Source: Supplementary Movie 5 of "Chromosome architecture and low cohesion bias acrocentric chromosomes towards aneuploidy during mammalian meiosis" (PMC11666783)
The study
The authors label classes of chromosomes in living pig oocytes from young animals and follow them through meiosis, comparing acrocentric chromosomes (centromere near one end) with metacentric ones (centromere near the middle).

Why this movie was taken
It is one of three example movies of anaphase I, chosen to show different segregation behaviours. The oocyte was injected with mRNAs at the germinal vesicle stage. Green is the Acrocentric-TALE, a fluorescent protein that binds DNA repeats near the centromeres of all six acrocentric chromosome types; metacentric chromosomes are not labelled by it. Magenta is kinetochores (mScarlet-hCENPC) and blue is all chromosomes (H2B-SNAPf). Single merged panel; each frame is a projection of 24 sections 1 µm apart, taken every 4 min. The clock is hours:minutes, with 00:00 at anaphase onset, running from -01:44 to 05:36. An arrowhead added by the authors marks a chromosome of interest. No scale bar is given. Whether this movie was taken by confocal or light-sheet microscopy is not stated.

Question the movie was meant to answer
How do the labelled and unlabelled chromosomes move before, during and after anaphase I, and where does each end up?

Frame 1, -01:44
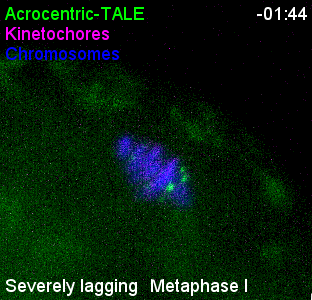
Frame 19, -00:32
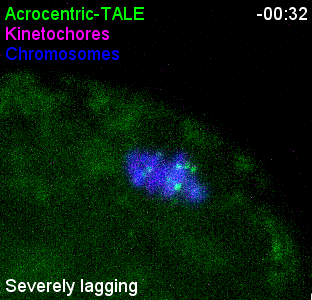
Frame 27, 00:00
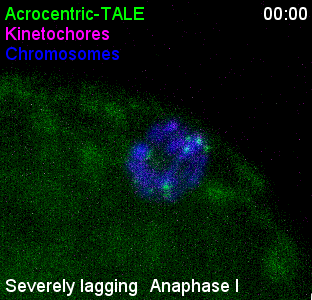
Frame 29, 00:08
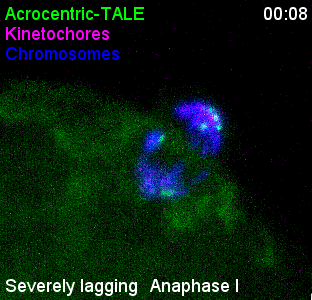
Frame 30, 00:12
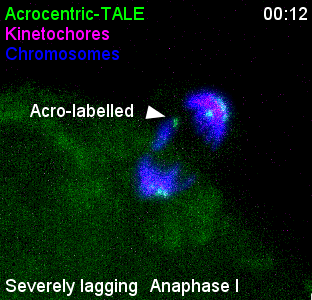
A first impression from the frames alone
The severe laggard may be the slow-aligning acrocentric already off the plate before anaphase. Seen: an H2B body protrudes from this corner of the plate from about -01:28. By -00:40 it carries a small TALE focus on its plate-facing side, and it rejoins the band by about -00:32. TALE signal remains at that end at -00:24 and, faintly, at -00:08. At 00:00 the laggard's focus sits on the ring's rim on the same flank. The notes treat the slow aligner and the laggard as unrelated. Established: kinetochores attached to both poles can satisfy the oocyte checkpoint, so a recently corrected or uncorrected bivalent can enter anaphase. Inference: if they are one chromosome, lagging was foreshadowed by an hour of poor alignment, with only about half an hour in the plate before separation began. The link rests on position across 4-min projections in a crowded plate.

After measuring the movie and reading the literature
Slow-aligning chromosome may be the laggard, unproven
In one pig oocyte a chromosome that sat off the metaphase plate for nearly an hour may be the one that later lagged, but its label merges with a neighbouring one before division, so the movie cannot show it; in one other oocyte an off-plate chromosome trailed its labelled neighbours but still separated correctly.

The question is whether a chromosome that struggles to align is the one that later lags. The decisive test, following one label from the off-plate body to the laggard, was run and did not support the link: the tracker failed its positive control, could not tell the two candidate foci apart, and at the measured step size favoured the neighbouring focus. Paired 3D kinetochores and a count across oocytes cannot be obtained from these projections. So 0 of 1 severe events is proven.

What is seen is real. From about -01:28 a chromosome body stands off the egg-side face of the plate, at the end with few labelled centromeres, and rejoins the band by -00:32. An acrocentric label on its plate-facing side is strong from -48 to -36 min and weak before. The severely lagging acrocentric leaves from the same flank. A second focus sits beside the body. Where I could choose a pair, the two stay 7-17 px apart, as homologous centromeres might, but the choice was by hand, three ambiguous frames were left out, and a third focus lies near. The foci fuse at -24 min. At 00:00 a weak focus lies on the egg side of this flank; if it is the partner, the two moved apart at once, which counts against the reader's idea and fits poorly with the authors' statement of missegregation. Both foci stayed egg-side of the centroid until onset, so 'aligned' may overstate it. I put the same-bivalent reading at about 0.5.

A sister movie gives 1 followed example. In the oocyte labelled 'No lagging', an acrocentric pair sits with its midpoint 22-32 px to one side of the chromatin centroid until -4 min, then its foci go to opposite sets. At 12 min the trailing focus is 9 px past the centroid while three labelled neighbours are at 25-38 px; it later joins them. Unlabelled chromosomes were not ranked, and a third focus lay near the pair earlier, so the pairing is inferred. Movie 4 is untestable.

The paper shows that acrocentrics misalign and lag more as a class; I found no chromosome-by-chromosome link in the passages and Fig. 2 panels examined. In human cancer cells, tracked late-aligning chromosomes do lag more, so the principle is known. What remains is a possible case in pig meiosis I. Merotely and checkpoint satisfaction are untested.

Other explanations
1. Neighbouring acrocentrics, about 0.35: the notch focus gives the laggard and the body's chromosome leaves promptly for the egg. For: back-trace at the measured step size, weak egg-side focus at 00:00, a third focus near this end. Against: sustained spacing like that of a homologue pair; few clear foci on this flank at 00:00.
2. Laggard from elsewhere, hidden by projection, about 0.12. For: 24-section projection, fewer than 12 expected foci resolved, failed positive control. Against: would need steps larger than those measured.
3. Body unlabelled or its focus is noise, about 0.03. Against: four successive foci of 64-75 at -48 to -36 min.
Separate caution: standing at the plate edge need not be an error. In Movie 3 a protruding pair separated correctly, so protrusion alone does not foretell loss (1 of 1 traceable).

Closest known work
Nearest: PMC6359495 (opened at passages). In human cancer cells, tracked late-aligning chromosomes lag more often. Same chromosome-level link; differs in being mitosis, with the significant result obtained after CENP-E inhibitor washout. What is left as new is only a possible case in pig oocyte meiosis I.
PMC8629432 (opened at passages): metaphase dynamics predict slow anaphase kinetochores in human cells; position within the plate (radius) did not differ. Mitosis.
PMC6680117 (opened at passages): laggards tracked in mouse meiosis II; fewer than 10% missegregate.
PMC4507009 (opened at passages): tracked meiosis I errors in aged mouse oocytes, 80% preceded by bivalent separation; a different precursor.
PMC4755749 (not opened, abstract opening): split sister kinetochores let human bivalents rotate.
PMC11666783, source (opened at passages): misalignment and lagging shown for acrocentrics as a class.

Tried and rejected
Probabilistic back and forward tracing: positive control failed, so not used as proof. One-to-one assignment: changes with the cutoff. TALE intensity as fingerprint: left-end foci vary between about 44 and 114 and overlap. Pair spacing: positions chosen by hand and frames 14, 21 and 22 omitted, so supportive only. 'Only two foci at this end': dropped, since a third appears nearby at -32 to -24 min and three at -20. Following the laggard's homologue after 00:00: no reliable focus; a faint H2B fragment at 20-28 min cannot be assigned. Movie 4's laggard: cannot be traced to the unlabelled off-plate bodies before about -01:00.

